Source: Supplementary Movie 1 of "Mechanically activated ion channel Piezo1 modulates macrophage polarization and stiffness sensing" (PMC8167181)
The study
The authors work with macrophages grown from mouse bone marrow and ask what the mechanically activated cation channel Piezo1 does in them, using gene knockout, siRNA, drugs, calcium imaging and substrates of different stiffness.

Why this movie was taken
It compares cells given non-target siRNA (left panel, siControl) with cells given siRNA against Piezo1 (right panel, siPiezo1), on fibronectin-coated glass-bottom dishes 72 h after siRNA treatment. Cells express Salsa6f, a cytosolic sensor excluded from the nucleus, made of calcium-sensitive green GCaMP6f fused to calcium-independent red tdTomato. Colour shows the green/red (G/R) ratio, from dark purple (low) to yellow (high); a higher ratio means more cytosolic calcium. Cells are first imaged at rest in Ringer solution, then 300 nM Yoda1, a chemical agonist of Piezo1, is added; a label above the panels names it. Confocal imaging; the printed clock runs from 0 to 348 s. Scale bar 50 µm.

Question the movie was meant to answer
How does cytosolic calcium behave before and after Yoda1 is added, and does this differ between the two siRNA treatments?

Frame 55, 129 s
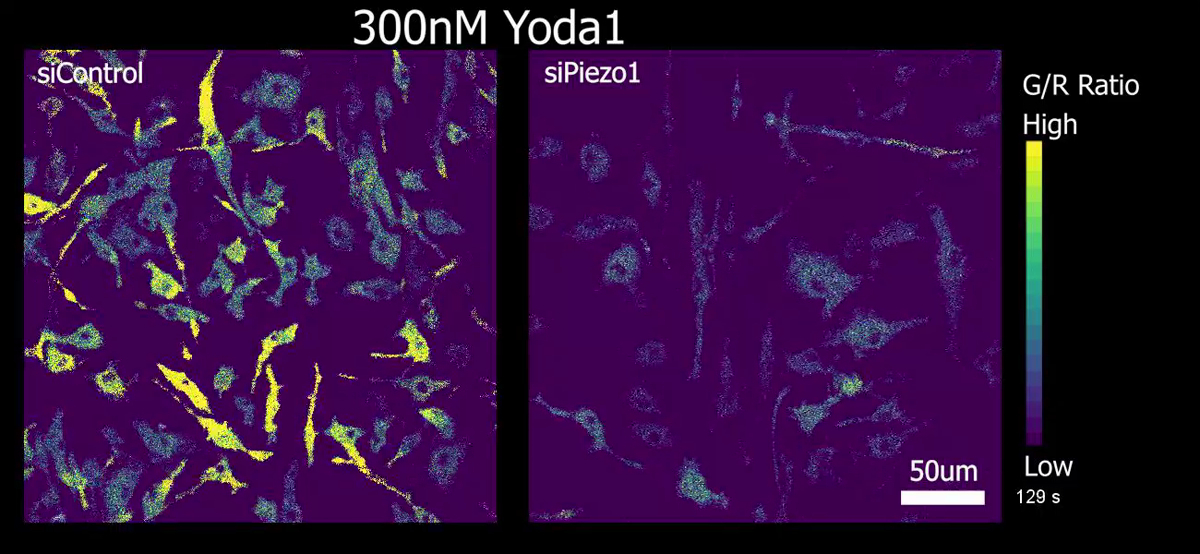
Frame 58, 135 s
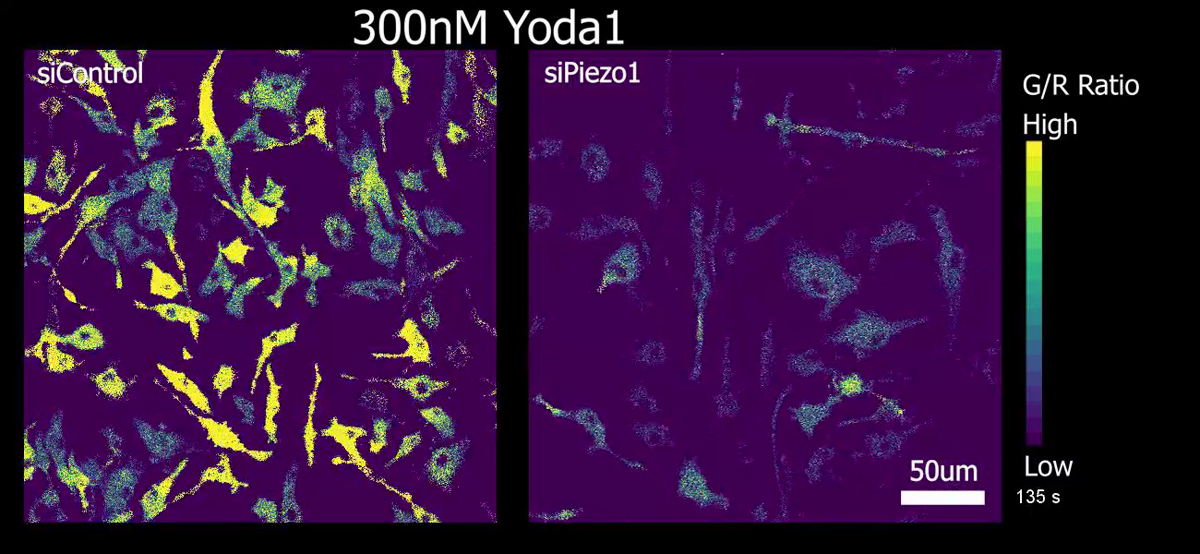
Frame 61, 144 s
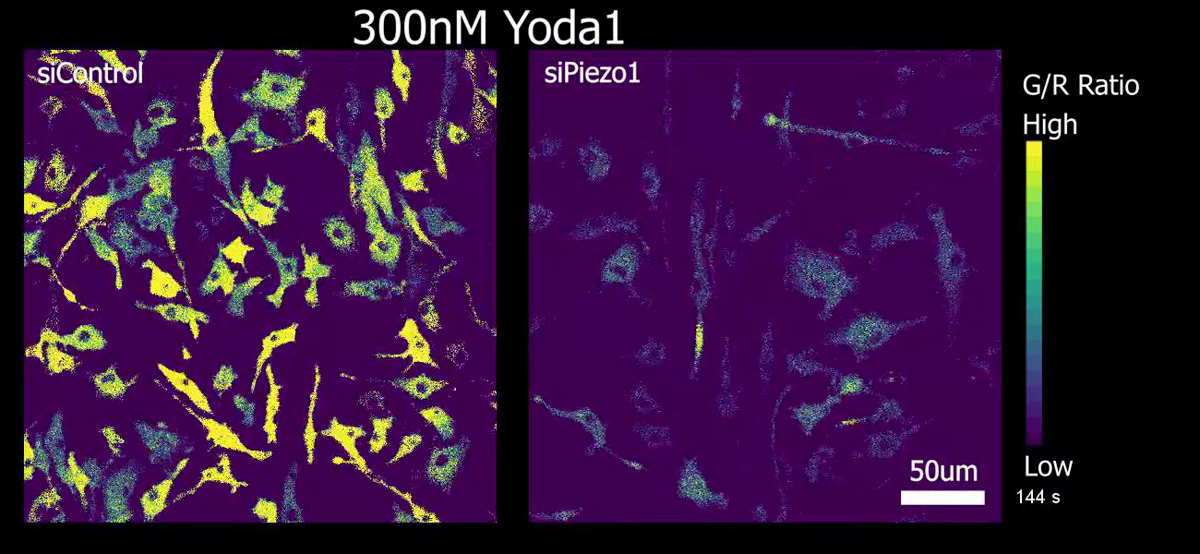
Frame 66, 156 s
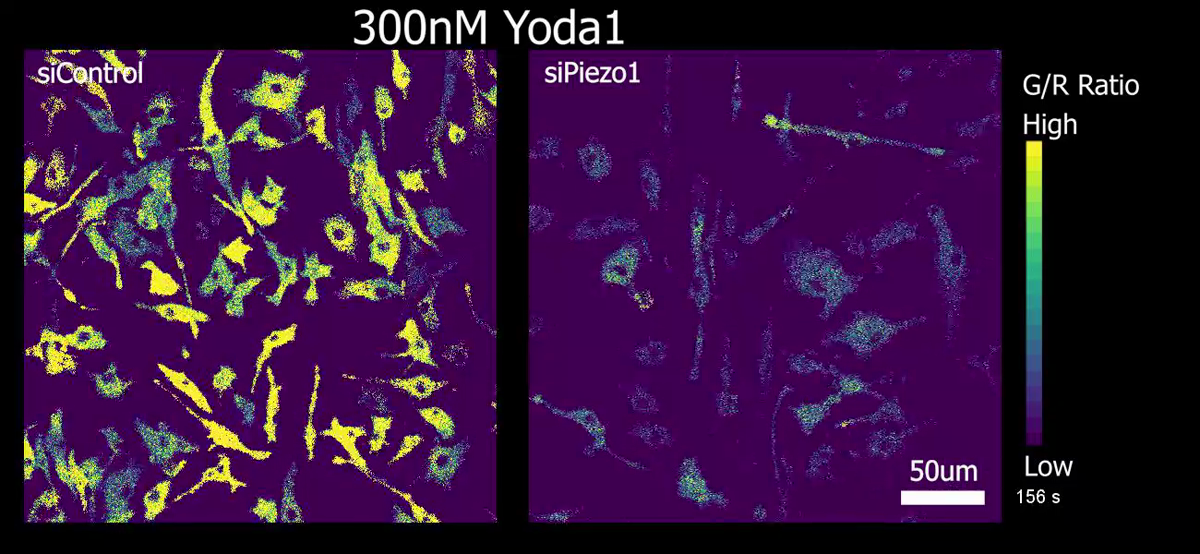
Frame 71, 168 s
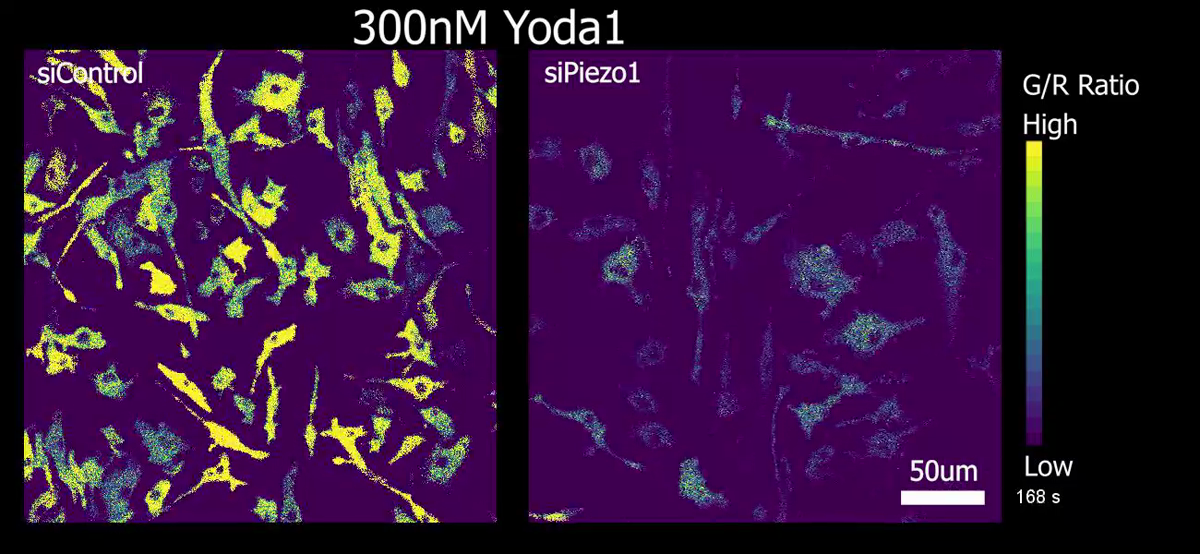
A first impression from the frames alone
One cell holds two calcium compartments split at the nucleus, and their polarity later reverses. Frames: at 126-156 s the shaft above the nucleus is saturated while the cytosol below it stays much lower, with a fairly sharp step at the nucleus. By about 186 s the lower half is the brighter one. After both halves fill, the upper shaft is again lower than the lower body at 228-234 s, and the lower shaft refills first near 258-267 s. Inference: a difference lasting about 30 s within one cytosol implies separate, sustained influx and clearance on each side, perhaps with the nucleus and perinuclear organelles narrowing the diffusion path. The reversal argues against a fixed difference in channel density alone. In a migrating macrophage, such a split could let front and rear signal independently.

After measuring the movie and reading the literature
One long macrophage fills with calcium half first
When a drug that opens Piezo1 channels was added, one very long macrophage (1 of 5 cells measured on both sides of the nucleus) filled with calcium above its nucleus and stayed much lower below it for about 50 seconds, with brief reversals later; limited calcium spread can explain this without a wall at the nucleus.

This rests on one cell. Of five control macrophages that I could measure on both sides of a visible nucleus, only this one held a large calcium difference for 20 s or longer; the other four, about a third of its length, did not. The tests that would settle the mechanism (raw channels, a membrane label, diffusion across the nucleus) cannot be run on this movie.

What is seen: after Yoda1, calcium rises first in the shaft above the nucleus (116-119 s), sweeps about 30 um in 12 s and then stops. From 124 to 174 s the upper half is almost wholly at the top of the colour scale and the lower half far below it (251 against 103 of 255 at 131-147 s; resting difference -7 +/- 3). Duplicate frames and drift do not explain it. The cap hides gradients in the upper half.

The lead does change sides later, but briefly. The reversal at 186 s is a single sample; the clear one is 226-238 s (161 against 225 over 228-240 s), and the upper half leads again by 331-348 s. After baseline subtraction the lower half leads by more than 30 units for only 14 s in a row. A fixed difference in channel number alone is therefore unlikely.

The nucleus as divider is not established. The front passes its level without visible delay and stalls several micrometres below. The fall is graded, 5.4 +/- 0.6 um, and a diffusion-clearance model without narrowing fits it. In the reversed phase the trough lies about 13 um above the nucleus. Fast fluctuations are no less shared across the nucleus than elsewhere at the same distance. Against my reading, slow trends are less shared across it than the within-side average at 25-40 px, and mild narrowing fits as well or slightly better. So a strong barrier is unlikely, a mild one is open.

I infer regionally varying entry in a cell longer than calcium's spread. Piezo1 dependence of the split itself is untested, since knockdown cells hardly respond. Two abutting cells are not excluded.

My rough count of end-to-end differences (12 of 40) mixes fused cells and edges and does not count as replication. Two other movies were not fair tests.

The paper calls Yoda1 responses global and local events a feature of rest and cytokines. Yoda1-induced polarised calcium is known in myoblasts (PMC10741634). What is left is a time course in one macrophage: a modest qualification of 'global'.

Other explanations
1) Nucleus and perinuclear organelles as a diffusion barrier: about 15% as a significant contributor. For: stall within 10 um of the nucleus for about 40 s; lower raw correlation across it; mild narrowing (25-50%) fits as well or slightly better. Against: front passes the nuclear level with no delay visible at 3 s sampling; severe narrowing fits worse when entry is above the nucleus; later trough lies elsewhere; four other cells with a visible nucleus show no sustained split there.
2) Two abutting or overlapping cells: about 8%. For: no membrane label, other processes cross the lower tail. Against: one visible nucleus, continuous outline, similar resting index on both sides, graded step.
3) Display artefact or focus: about 5% for the whole effect. The cap flattens the upper plateau; lower values are not capped; no lateral drift. Focus cannot be checked directly in a ratio movie. The dark nucleus is sensor exclusion. Another split cell at the lower edge changes outline and was not used.
4) Fixed difference in channel density alone: under 5%; the sign changes at least twice.
5) Uneven drug arrival: may set the initial order (field fills over about 20 s), but would not by itself give a 50 s split or a reversal.

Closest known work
Nearest: PMC10741634 (passages opened), C2C12 myoblasts: Yoda1 raises front calcium relative to the cell centre, dependent on Piezo1. Same: polarised cytosolic calcium after Yoda1 in an elongated cell. Differs: Fura-2 profiles after 30 min, no time course or reversal. Left as new: the 50 s time course with later brief reversals, in one macrophage.
PMC8167181 (opened): same cells; regional events at rest and with cytokines, Yoda1 called global.
PMC12772526 (passages opened): microglia; local events, stop-and-go propagation mainly at branch points; not Piezo1 agonist.
PMC7593626 (passages opened): steady front-rear calcium gradient in migrating myoblasts.
PMC7704053 (abstract only): model in which signal inactivation sharpens spatial signals; different signal and cell.
Seven queries returned no reversing calcium split at the nucleus in a macrophage; a limited search.

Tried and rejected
Automatic end-to-end count (12 of 40 elongated siControl objects at 20 s or more, both signs for 12 s or more in 5 of 40, 0 of 18 siPiezo1): rejected as replication, because objects include fused cells, label text and panel edges, siPiezo1 responses are too small to pass, and the cleaner nucleus-centred test gave 0 of 4 other cells. A fifth candidate (object 10) was unscorable: too few pixels on one side of the assigned nucleus. At a lower threshold of 30, object 32 just reaches 20 s. Lower-edge cell: shape and focus change. Kymographs of twelve components: no convincing second reversing nuclear split. 'Lower shaft refills first at 258-267 s': distal lower shaft rises 171 to 218 over 252-267 s while upper is 124-141, but the averaged difference over the proximal lower shaft is small (-28 +/- 10). Model run in a check failed on an array size and was rerun in a check.

